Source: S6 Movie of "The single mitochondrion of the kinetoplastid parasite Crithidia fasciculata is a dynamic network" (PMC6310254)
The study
Each C. fasciculata cell has only one mitochondrion. The authors label it with GFP and use fixed and live cells to examine its shape and behaviour through the cell cycle, in the swimming form (nectomonads) and the adherent, non-motile form (haptomonads).

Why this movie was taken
To follow the mitochondrion of living haptomonads in a cluster (rosette) that includes a dividing cell. No drug treatment is mentioned. Top panel: mitoGFP (green), GFP targeted to the mitochondrial matrix, shown as maximum projections of confocal z-stacks; its brightness varies between cells because it is expressed from a plasmid. Bottom panel: greyscale, apparently the matching transmitted-light view, not described in the caption. Cells were kept at 27°C. The printed clock (min:s) runs from 00:00 to 27:20 over 83 frames, about 20 s apart. Scale bar 10 µm. Which of the two confocal microscopes was used is not stated for this movie.

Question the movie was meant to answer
What happens to the single mitochondrion when an adherent cell divides, and how does its timing relate to that of the cell body?

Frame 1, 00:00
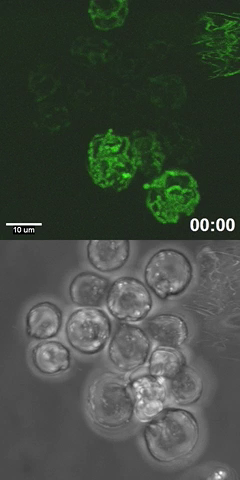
Each rounded body in this rosette is a haptomonad, the adherent form of *C. fasciculata*. In other work, haptomonads hold on through a shortened flagellum with a hemidesmosome-like plaque. Each cell has one mitochondrion, whose genome, the kinetoplast DNA, is concentrated at one site and physically linked to the flagellar basal body. Because that organelle cannot be made anew, a dividing cell must split it so that each daughter inherits a connected piece with its own kinetoplast. The movie tests whether this split precedes, accompanies or follows cleavage of the cell body.

At the start, the matrix GFP shows the mitochondrion as a branched network of tubules and loops spread through the cell, in the two brightest cells and a fainter one between them. A maximum projection flattens overlapping tubules, so it cannot alone prove that each network is continuous. Neighbours with little signal probably carry less plasmid expression; the transmitted view shows they are whole cells.

Neither bright cell has a clear cleavage furrow or two separate networks, so division has not visibly begun in them. Small notches on some neighbours could be early furrows or flagellar pocket openings. The streaked signal beside the rosette is probably a motile cell smeared during scanning.

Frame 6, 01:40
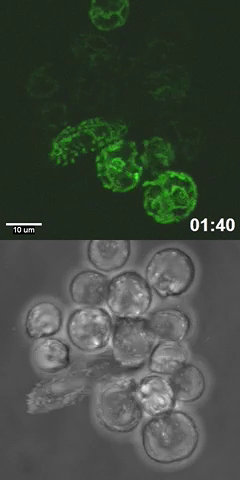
Within the adherent cells the mitochondrion is already being reshaped, but nothing divides yet. In the two brightest haptomonads, loops open, close and shift between successive 20-second samples, while each network still fills its cell. In the lower one, the knobbed tubule near the edge stays in place at first, then loses its distinct bulb. This could reflect tubule movement, fusion and fission, or only cell rotation changing the projection; the images cannot separate these.

The brightest cell's network becomes dented on the side facing its faint neighbour, most clearly around 01:00. From about 00:40 the transmitted view shows a matching notch beneath a small lip of the cell body, so body and mitochondrion share the indentation. The dent in the network varies and is shallower by 01:40, so a pressing neighbour or flagellar pocket is as plausible as an early furrow.

A fast-moving GFP-positive cell, probably a nectomonad, appears against the rosette only at 01:40, and the adjacent haptomonad shifts about 2 µm, probably jostled. The visitor's dotted signal most likely comes from movement during scanning, not mitochondrial fragmentation. The first streak vanished within 20 seconds, supporting its identification as a swimmer.

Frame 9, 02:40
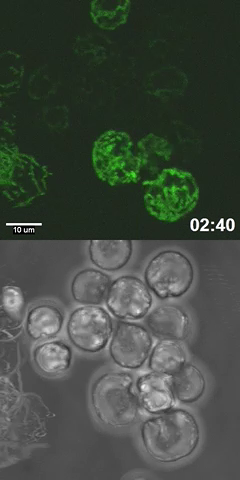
The brightest haptomonad keeps the notch it has shown since about 00:40 on the side facing its faint neighbour, and the notch now reads as a distinct cleft, roughly 1.7 µm deep by 02:40. The mitochondrion bends around it into a kidney shape. An early cleavage furrow is now more plausible than at 01:40, though a flagellar pocket or the neighbour's pressure still fits. The matrix GFP remains one mass around the cleft, so if this is a furrow, ingression has begun before any visible mitochondrial split.

The lower bright cell also shows a notch facing this group, beside a gap in its network, but no division. Both networks look more densely packed with tubules by 02:40. Cell rotation or real remodelling could explain this.

The visitor stayed against the rosette for at least 40 seconds before leaving, so it was not simply passing. By 02:40 GFP-positive material with smeared, whip-like flagella lies beyond the opposite small haptomonads: probably the same swimmer or others arriving.

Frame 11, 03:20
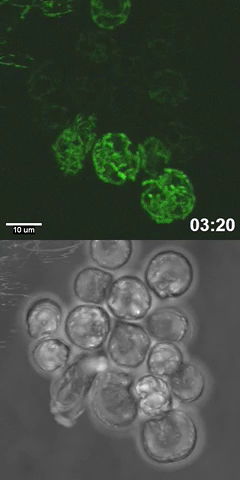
The brightest haptomonad still has one mitochondrial mass and has not visibly divided. Its cleft remains in the transmitted view at 03:20, but the GFP dent looks narrower, with tubules lining the side facing the faint neighbour. An early furrow should deepen, so this weakens that reading without excluding it; at 03:00 a passing motile cell obscured the site. The network's tubules also look more separate by 03:20, as do those in the lower bright cell, whose notch persists. Tubule rearrangement or cell rotation could explain both.

Rotation is a real concern: one small outer haptomonad's notch moves from its underside toward its flank within 20 seconds, probably because the cell pivots on its attachment. The faint neighbour looks two-lobed at 03:20, making it another candidate divider, though overlapping cells would look similar.

A GFP-positive swimmer now sits wedged between the brightest haptomonad and the small outer pair. Its network looks dense, but scanning smear prevents judging its true shape.

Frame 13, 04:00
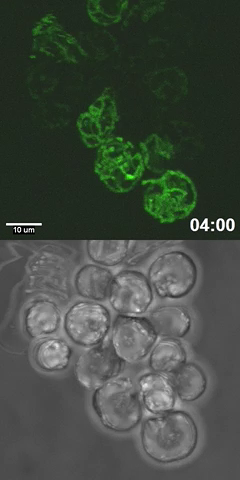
The wedged swimmer has nearly stopped, so its mitochondrion can now be read: a few thin tubules join into large open loops along a pear-shaped body. The dense network I described at 03:20 was therefore largely smear. Between 03:40 and 04:00 its narrow end points into the rosette between round haptomonads, and its body looks broader in transmitted light. It may be settling flagellum-first, as nectomonads do when they become haptomonads, but attachment is not visible and it could still leave. The brightest haptomonad shifts about 2 µm away from it, probably pushed.

That haptomonad keeps its cleft and an undivided mitochondrial mass; the cleft has not clearly deepened. In the lower bright cell, tubules become concentrated away from the notch, leaving a sparse region crossed by an arm reaching toward it. Remodelling or slight rotation could do this. The faint neighbour's lobes have not separated further, so its candidacy as a divider gains no support.

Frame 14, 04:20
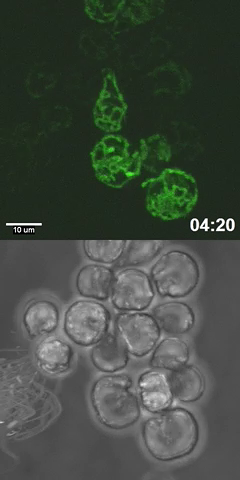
The wedged swimmer now looks more like a nectomonad settling into the rosette. It has shifted about 4 µm inward, and its narrow end reaches between the round haptomonads while its broad end faces out. Its mitochondrion follows this teardrop: long tubules converge along the narrow part and loops fill the broad part, so the network extends through most of the cell. Flagellar attachment still cannot be seen.

As it moves away, the brightest haptomonad shifts back by about 1 µm, consistent with released pressure. Its cleft is sharper in transmitted light, and the mitochondrion shows a more open gap there, between an upper lobe and an arm lining the side facing the faint neighbour. This revives the furrow reading, but relaxation or rotation fits too; the mitochondrial mass remains joined below the gap. One small outer haptomonad shows its notch on the underside again, supporting pivoting.

The lower bright cell keeps its arm and sparse region, without dividing. Another motile cell or group, with little GFP, thrashes beside the rosette.

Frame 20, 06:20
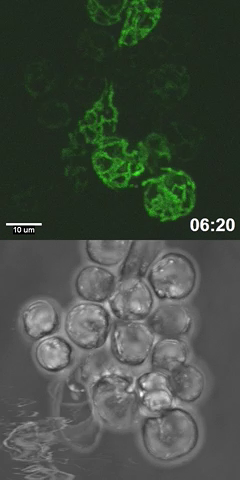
The brightest haptomonad still has one visibly joined mitochondrial mass, although its cleft persists throughout and reads as a longer, oblique line into the body by 06:00. Persistence through repeated jostling argues against simple neighbour pressure, but a flagellar pocket or fold still fits as well as a furrow. Its network opens into larger loops bounded by distinct tubules, probably through remodelling, though rotation could contribute. The lower bright cell keeps its arm and does not divide.

The faint neighbour alternates between two-lobed and nearly oval (06:00) before looking two-lobed again, so pivoting or overlap explains it better than steady cleavage.

The wedged swimmer holds its place until 06:00, supporting settlement. At 06:20 other motile cells crowd in and its network skews sideways, yet its narrow end still points into the rosette. The scattered GFP beside it is probably a moving cell, not mitochondrial fragmentation.

Another elongated GFP-positive cell lodges at the rosette's far end from 06:00, and a nearby haptomonad shifts inward, probably pushed.

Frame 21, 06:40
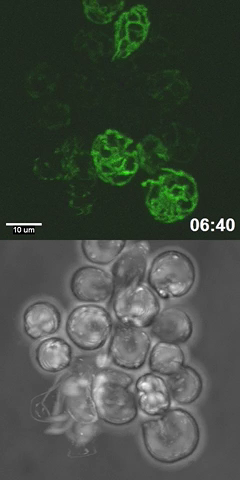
The wedged swimmer has apparently failed to settle. Its bright, tapering network is gone from between the haptomonads at 06:40, so the settlement I favoured was probably only a stay of several minutes. Thrashing flagella and weak, broken GFP now lie against the brightest haptomonad. These probably belong to the motile group, whose movement scatters the signal, though the departing swimmer could be among them.

With that space cleared, the brightest haptomonad's cleft stands out as a curved line between a smaller lobe and a larger one. Its mitochondrion is indented there but still joined along the opposite side. An asymmetric furrow fits, but so does a pocket or fold seen more clearly after slight rotation. The faint neighbour regains an oval outline around its inner groove, again arguing against steady cleavage.

At the rosette's far end, the elongated cell has moved about 3 µm inward, narrow end first, and now shows long tubules enclosing open loops. It may be settling, but the first visitor's departure urges caution.

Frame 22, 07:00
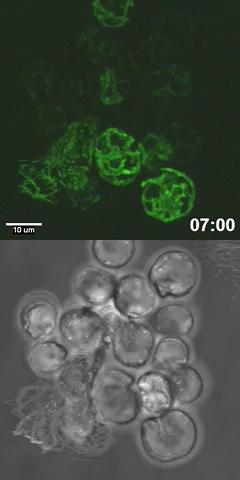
The motile cells are now disturbing the whole rosette rather than just its edge. The elongated cell at the far end has left its place, and a dimmer, compact GFP-positive network now sits deeper, between round haptomonads. It is probably the same cell, having slid about 15 µm inward in 20 seconds, though it could be a different visitor. Either way, the earlier cell had not settled at its 06:40 position. Haptomonads shift by about 1–3 µm around the intruder, and one moves into the vacated space. The rosette is therefore held loosely enough for its cells to be displaced without visibly breaking apart.

The motile group thrashes harder, its flagella recorded as a fan of repeated strokes. Its comb-like GFP is beating cells smeared by scanning, not fragmented mitochondria.

The brightest haptomonad, nudged about 1 µm toward its faint neighbour, keeps its cleft, and its mitochondrion still joins both lobes through looping tubules. The cleft has not clearly deepened, so furrow and pocket or fold remain unresolved. The lower bright cell remains undivided.

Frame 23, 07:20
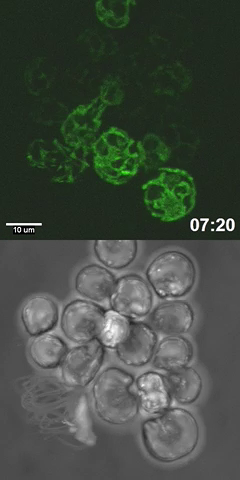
The first wedged swimmer, or a cell very like it, is back beside the brightest haptomonad and nearly still. Its mitochondrion again forms large open loops in the broad part and two long tubules along the narrow end, which points into the rosette. My 06:40 reading that it failed to settle now looks premature: beating neighbours may have displaced or smeared it. Return by the same cell or replacement by another remains possible, and attachment is still unseen.

The deeper intruder has also stopped between central haptomonads, where it is rounded and highly refractile, with a small, dim network. The motile group is pulling back or thinning, and the lower small outer haptomonad shifts about 2 µm into the rosette.

The brightest haptomonad's cleft now opens as a clear, round-lipped notch facing its faint neighbour. This favours a furrow slightly, but rotation or a pocket could produce it. Its mitochondrion remains visibly joined, as broad loops. The lower bright cell's network shows larger gaps above a dense mass, without dividing.

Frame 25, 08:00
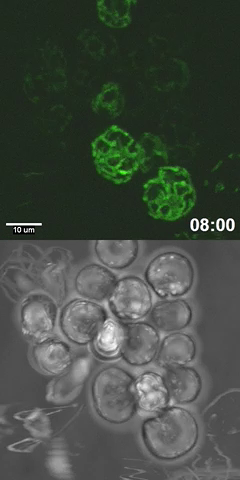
The swimmer beside the brightest haptomonad still has not settled: its long tubules smear at 07:40 as motile cells thrash over it, and by 08:00 its network is gone. A pale, defocused elongated cell occupies that space without matching GFP, so it is probably a low-expressing newcomer, or the swimmer moved between recordings. This undercuts my 07:20 support for settlement.

The deeper intruder remains, edging about 3 µm toward the vacated side and becoming teardrop-shaped. Its mitochondrion now reads as a brighter ring of loops, probably through reorientation or better capture rather than growth.

The brightest haptomonad's open notch persists at 07:40. By 08:00 it is smoother, where the cell partly abuts its faint neighbour, but it is still about 1.6 µm deep, against about 2 µm at 07:20. Slight rotation or overlap could soften it, so this change does not separate a furrow from a stable pocket or fold. The mitochondrion remains one looped mass. The lower bright cell's dense mass resolves into rounded loops within 20 seconds, by remodelling or rotation, without division.

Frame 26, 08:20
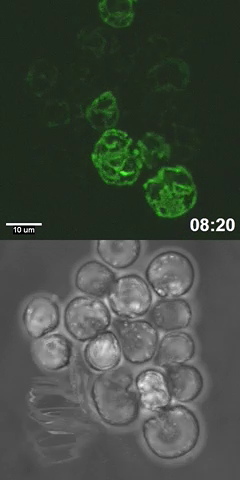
The brightest haptomonad's notch, facing its faint neighbour, sharpens again into a deep, rounded bay. Its smoother outline at 08:00 was therefore probably slight rotation or overlap rather than a furrow regressing, and both a furrow and a stable pocket or fold remain possible. The mitochondrion opens a matching gap at the cell edge, while its tubules still join both lobes on the far side. If this is a furrow, cell-body ingression still precedes any visible mitochondrial split.

The deeper intruder slides about 3 µm toward the brightest haptomonad and becomes broader, rounder and less refractile. Its mitochondrion forms a larger teardrop of peripheral tubules with cross-links, probably because the cell has tipped over; true rounding toward the haptomonad form is possible but unproven. A central haptomonad bulges into the space it leaves, showing that these cell bodies deform.

The lower bright cell's loops give way to a dense central mesh beside its notch, more likely rotation than remodelling given the rapid reversal. The pale newcomer has gone, while flagella beat nearby.

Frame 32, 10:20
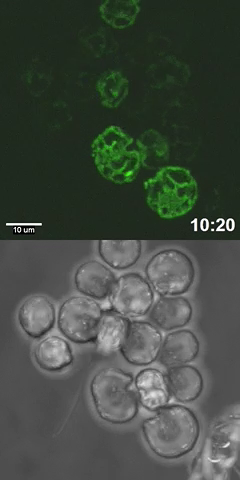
The brightest haptomonad keeps its cleft for the whole two minutes, even though the motile group has moved away to the lower bright cell. This argues that the cleft belongs to the cell rather than being pressed in from outside. From 09:40 it reads as a sharper inward fold under an overhanging lip, so a furrow gains some support, though a pocket still fits because it does not advance steadily across the cell. The mitochondrion has a gap at the cleft but remains joined around it.

The deeper intruder stays teardrop-shaped until 10:00, its peripheral tubules converging toward the rosette. By 10:20 it has driven about 6 µm inward, narrowing between haptomonads as its network compacts into a small mesh. It had therefore probably not settled. A long flagellum beside the rosette stays in place during this move, so it probably belongs to another cell.

The lower bright cell's central mesh and surrounding loops persist beside its notch, more stable than the earlier rapid changes. The faint neighbour remains two-lobed without separating.

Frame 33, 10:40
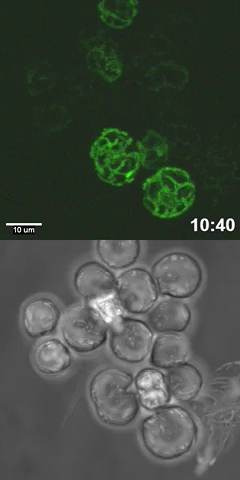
The intruder keeps driving into the rosette, travelling another 7 µm or so in 20 seconds until it lodges among the central haptomonads. It becomes angular and highly refractile and covers parts of its neighbours' margins, so it is probably squeezed or tilted partly over them. Its mitochondrion follows as an elongated, close mesh, which suggests that the network bends with the body rather than breaking, although projection could hide gaps. This further weakens the idea that it had settled. The haptomonads rearrange around it: one shifts about 3 µm into the space it left, while others are displaced by 1–3 µm.

The brightest haptomonad keeps its folded cleft through this disturbance. Its tubules now enclose larger, clearer loops, still joined around the gap, so neither the cell nor the mitochondrion has visibly divided. The lower bright cell retains its central mesh, but its notch is less open, probably through slight rotation. Beside it, the motile group beats its flagella in a broad fan.

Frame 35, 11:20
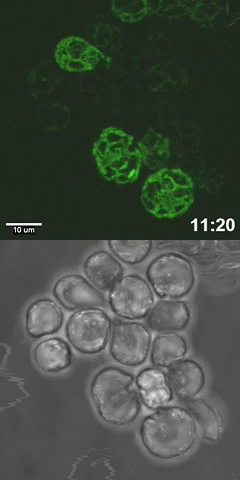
The intruder turns aside and swings out to the rosette's outer flank. Its body moves about 9 µm in 40 seconds, across the direction in which it drove in, and ends some 17 µm from where it sat at 10:00, while its narrow end stays within about 3 µm of where it had lodged among the haptomonads. That fits a cell pivoting about its flagellar end, so settlement regains some support after I discounted it at 10:40, though attachment remains unseen. As it flattens from an angular, refractile form into a teardrop, its mitochondrion opens from a compressed mesh into peripheral tubules with cross-links, drawn into a thin extension at the narrow end. The network thus appears to survive squeezing. Its brighter GFP probably reflects orientation, and the neighbouring outlines become clear again.

The brightest haptomonad keeps its cleft but stays undivided. Its inner loops become a denser central mesh while a short bright tubule near the margin holds its place, favouring local remodelling over large rotation. The lower bright cell and faint neighbour also remain undivided. A nearly still, elongated cell with little GFP now rests against the lower bright cell, while GFP-positive motile cells beat at the rosette's far end.

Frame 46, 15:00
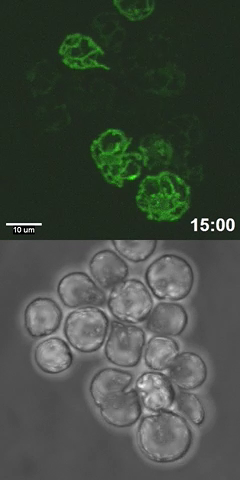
The brightest haptomonad is now almost certainly dividing: an indentation has formed on its outer margin, opposite the cleft, which a flagellar pocket or fold facing the rosette would not explain. With the motile group gone, this outer indentation becomes visible around 12:00 and deepens to about 0.7 µm by 14:40, while the inner end of the cleft extends as a slit from about 14:20. The two outline a pair of lobes, but the slit reaches only part of the way in and no continuous boundary crosses the body yet. The deeper ingression from the side facing the rosette would fit anterior-to-posterior cleavage, as in Trypanosoma brucei (PMC9117871).

The mitochondrion is being partitioned but is not yet visibly cut. Tubules draw into an upper ring of loops and a lower network, still joined through a dense central mesh. The short bright tubule stays in the lower lobe, arguing against large rotation. Cell-body cleavage is thus under way before visible mitochondrial separation.

The former intruder keeps its place, its narrow tubular extension pointing inward while its body becomes less tapered, strengthening the case for settlement. The elongated, weakly expressing cell beside the lower bright cell also stays and shortens, so it is probably a second settler. The lower bright cell rearranges its loops without dividing.

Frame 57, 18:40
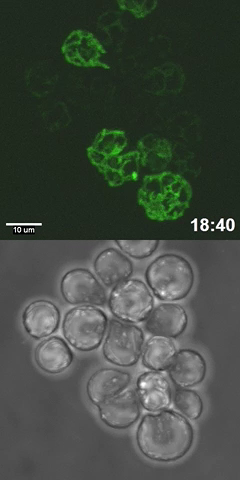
The dividing haptomonad cleaves across its body in this interval, yet its mitochondrion still appears to bridge the two daughters. The slit, partial at 15:00, continues as a dark boundary across most of the body by 16:20 and meets the outer indentation by 18:40, leaving two well-defined lobes lying closer together. Transmitted light cannot show whether any cytoplasm still connects them.

The dense central mesh of the mitochondrion gradually thins into a few tubules bordering open loops, leaving a ring in the upper lobe linked to the lower network mainly along the outer side. That is what progressive removal of cross-connections before a final cut would look like, although tubules overlapping in projection could mimic a link. The short bright tubule at the lower lobe's edge is a rod until about 15:40 and a compact knob from about 17:20. It was already compact around 12:00–12:40, so this is a change of shape or viewing angle rather than a one-way contraction; it may be a matrix-filled swelling.

The lower bright cell's dense mesh shifts aside as larger gaps open, without cleavage. The former intruder keeps its inward extension while its network becomes more compact, further supporting settlement. The elongated newcomer beside the lower bright cell, there since about 11:00, goes from teardrop to nearly round, probably rounding up as it settles, though pivoting could contribute.

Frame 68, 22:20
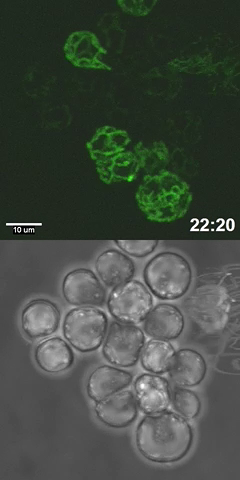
The dividing haptomonad is close to completing cleavage of its body, while its mitochondrion is nearly, but not demonstrably, in two parts. In transmitted light the boundary now runs from the inner slit to a sharper notch on the outer margin, and the upper daughter tapers toward the rosette. Final cytoplasmic separation cannot be judged.

The mitochondrion increasingly follows these two outlines: loops fill each daughter, a dark gap separates them on the inner side, and the remaining apparent link lies near the outer side. That fits late loss of cross-connections at the furrow, though tubules meeting in projection could mimic a bridge. The knob stays at the lower daughter's edge, again arguing against large rotation.

The former intruder keeps its position and inward tubules as its network opens into larger loops, further supporting settlement. The lower bright cell reshuffles its loops without cleaving. A motile group reaches the rosette's opposite flank by 22:20; its comb-like GFP is scanning smear.

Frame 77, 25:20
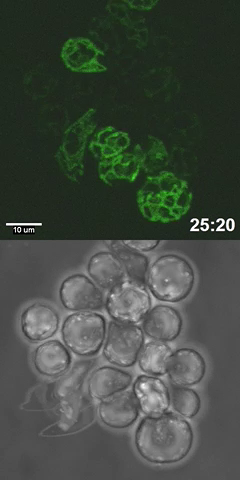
The two daughters now resemble separate, abutting cells, but their mitochondria still appear to touch. The body boundary persists through repeated jostling and the lower daughter looks rounder, although a thin cytoplasmic connection cannot be excluded. Gaps flank the mitochondrial junction by 24:40, and at 25:20 the apparent link is a narrow central contact rather than the outer-side link I described at 22:20. That fits a last tubule bridge being whittled down, but rotation or overlapping tubules could imitate it. The lower daughter's knob persists, drawn out from 24:40 into a bright streak nearly 3 µm long at 25:20.

The lower bright cell's dense mesh opens into fewer, larger loops without cleavage. Such remodelling therefore does not by itself signal division.

A GFP-positive swimmer lies beside the upper daughter at 24:00, its mitochondrion a slender ladder of tubules, and is gone by 24:20. Another motile group occupies that flank at 25:20. At the rosette's far end, an elongated, weakly expressing cell pushes in between haptomonads from 24:40 and is still wedged there at 25:20, with looped tubules. The former intruder keeps its position, and its inward tubules shorten slightly, further supporting settlement.

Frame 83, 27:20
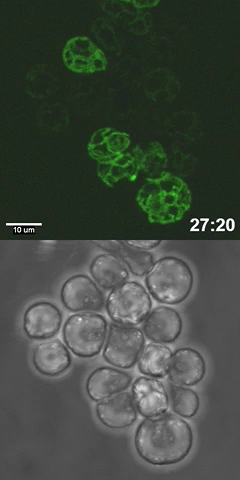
By the end of the movie, the haptomonad has divided into two closely apposed bodies, while its mitochondrion is partitioned but not demonstrably cut. A continuous boundary runs from the outer notch to the inner slit and stays after the motile group leaves by 26:20. In the quiet that follows, tubules run along both sides of this boundary and loops fill each daughter. Their close contact could be a last bridge or two separate networks overlapping in projection. The cell body therefore began cleaving well before its mitochondrion was partitioned, with mitochondrial scission at or near the end of cytokinesis.

The lower daughter's knob, drawn out at 25:20, is compact again from 25:40. It is probably a swollen, matrix-filled tubule whose shape changes.

The former intruder looks more like a haptomonad: the inward reach of its network has fallen from about 10 µm at 11:20 to 7 µm, and between 25:20 and 25:40 its forked tubules close into loops with only a blunt corner. A small pivot could contribute to that last step. In other work, cells that have just attached round up while the flagellum retracts over about two hours (PMC11520290), so this cell is probably only starting to settle. The cell beside the lower bright one is now nearly round, and the far-end arrival is still wedged in place. The lower bright cell keeps rearranging its loops without cleaving, so network remodelling continues outside division.

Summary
Each haptomonad keeps its single mitochondrion as a network of tubules and loops, which must be divided between daughters because it cannot be made anew. At 00:00 the brightest haptomonad has one undivided network. A notch facing the rosette is visible from about 00:40 and stays roughly 2 µm deep through repeated jostling; its later advance identifies it, in retrospect, as probably the cleavage furrow. An indentation on the opposite margin appears around 12:00, and the furrow lengthens from 14:20. A boundary crosses most of the body by 16:20 and all of it by 18:40, while the mitochondrion still joins both lobes. The dense central mesh thins over the same period, and by 22:20–25:20 only a narrow apparent link remains. At 27:20 two daughters lie pressed together, each filled with mitochondrial loops. The lower bright cell rearranges its network throughout without cleaving, so remodelling alone does not signal division. Motile cells repeatedly jostle the rosette, and some stay. One intruder drives deep into it by 10:40, swings out to the outer flank by 11:20, remains there and becomes less tapered. A second, weakly expressing cell rests beside the lower bright cell from about 11:00 and rounds up. A third is wedged at the far end from 24:40.

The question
The movie answers this partly. The single mitochondrion is shared between the daughters as the cell cleaves, and its visible partition lags behind the cell body: the notch is present from the first minute and the body boundary forms between about 15:40 and 18:40, while the network remains joined. Cross-connections are then lost (18:40–25:20), leaving loops in each daughter at 27:20. Mitochondrial scission therefore comes at or near the end of cytokinesis. The order of the final cuts is unresolved, because tubules overlapping in projection can mimic a bridge and transmitted light cannot exclude a cytoplasmic connection. Only one division was followed, its start may precede the movie, and kinetoplast segregation was not labelled.

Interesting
1. The furrow ingresses mainly from the side facing the rosette, probably the flagellar end, and hardly deepens for over ten minutes before crossing the body within about four. The outer margin indents before that crossing, so the future posterior ends may be shaped first. Confidence: moderate for one-sidedness and the change of pace, low for the cause. Test: image flagellar-plaque, basal-body and microtubule markers in many dividing haptomonads.

2. The former intruder's inward tubules shorten from about 10 µm (11:20) to 7 µm (27:20) and end as closed loops. Network shape may follow the cytoskeleton during settlement. Flagellar retraction takes about two hours in other work (PMC11520290), so this would be an early stage. Confidence: moderate that it settled, low about the mechanism, since pivoting also alters projections. Test: 3D imaging with attachment and microtubule markers.

3. The dividing cell carries one especially bright body near its margin from 00:00 onward. It alternates between a rod and a compact knob and ends in the lower daughter alone. It could be a matrix-filled swelling or a retracted tubule; a kinetoplast site is less likely, because both daughters must inherit one. Confidence: high that it persists, low about its identity. Test: label kinetoplast DNA, photobleach the knob's GFP to test matrix continuity, and follow with electron microscopy.

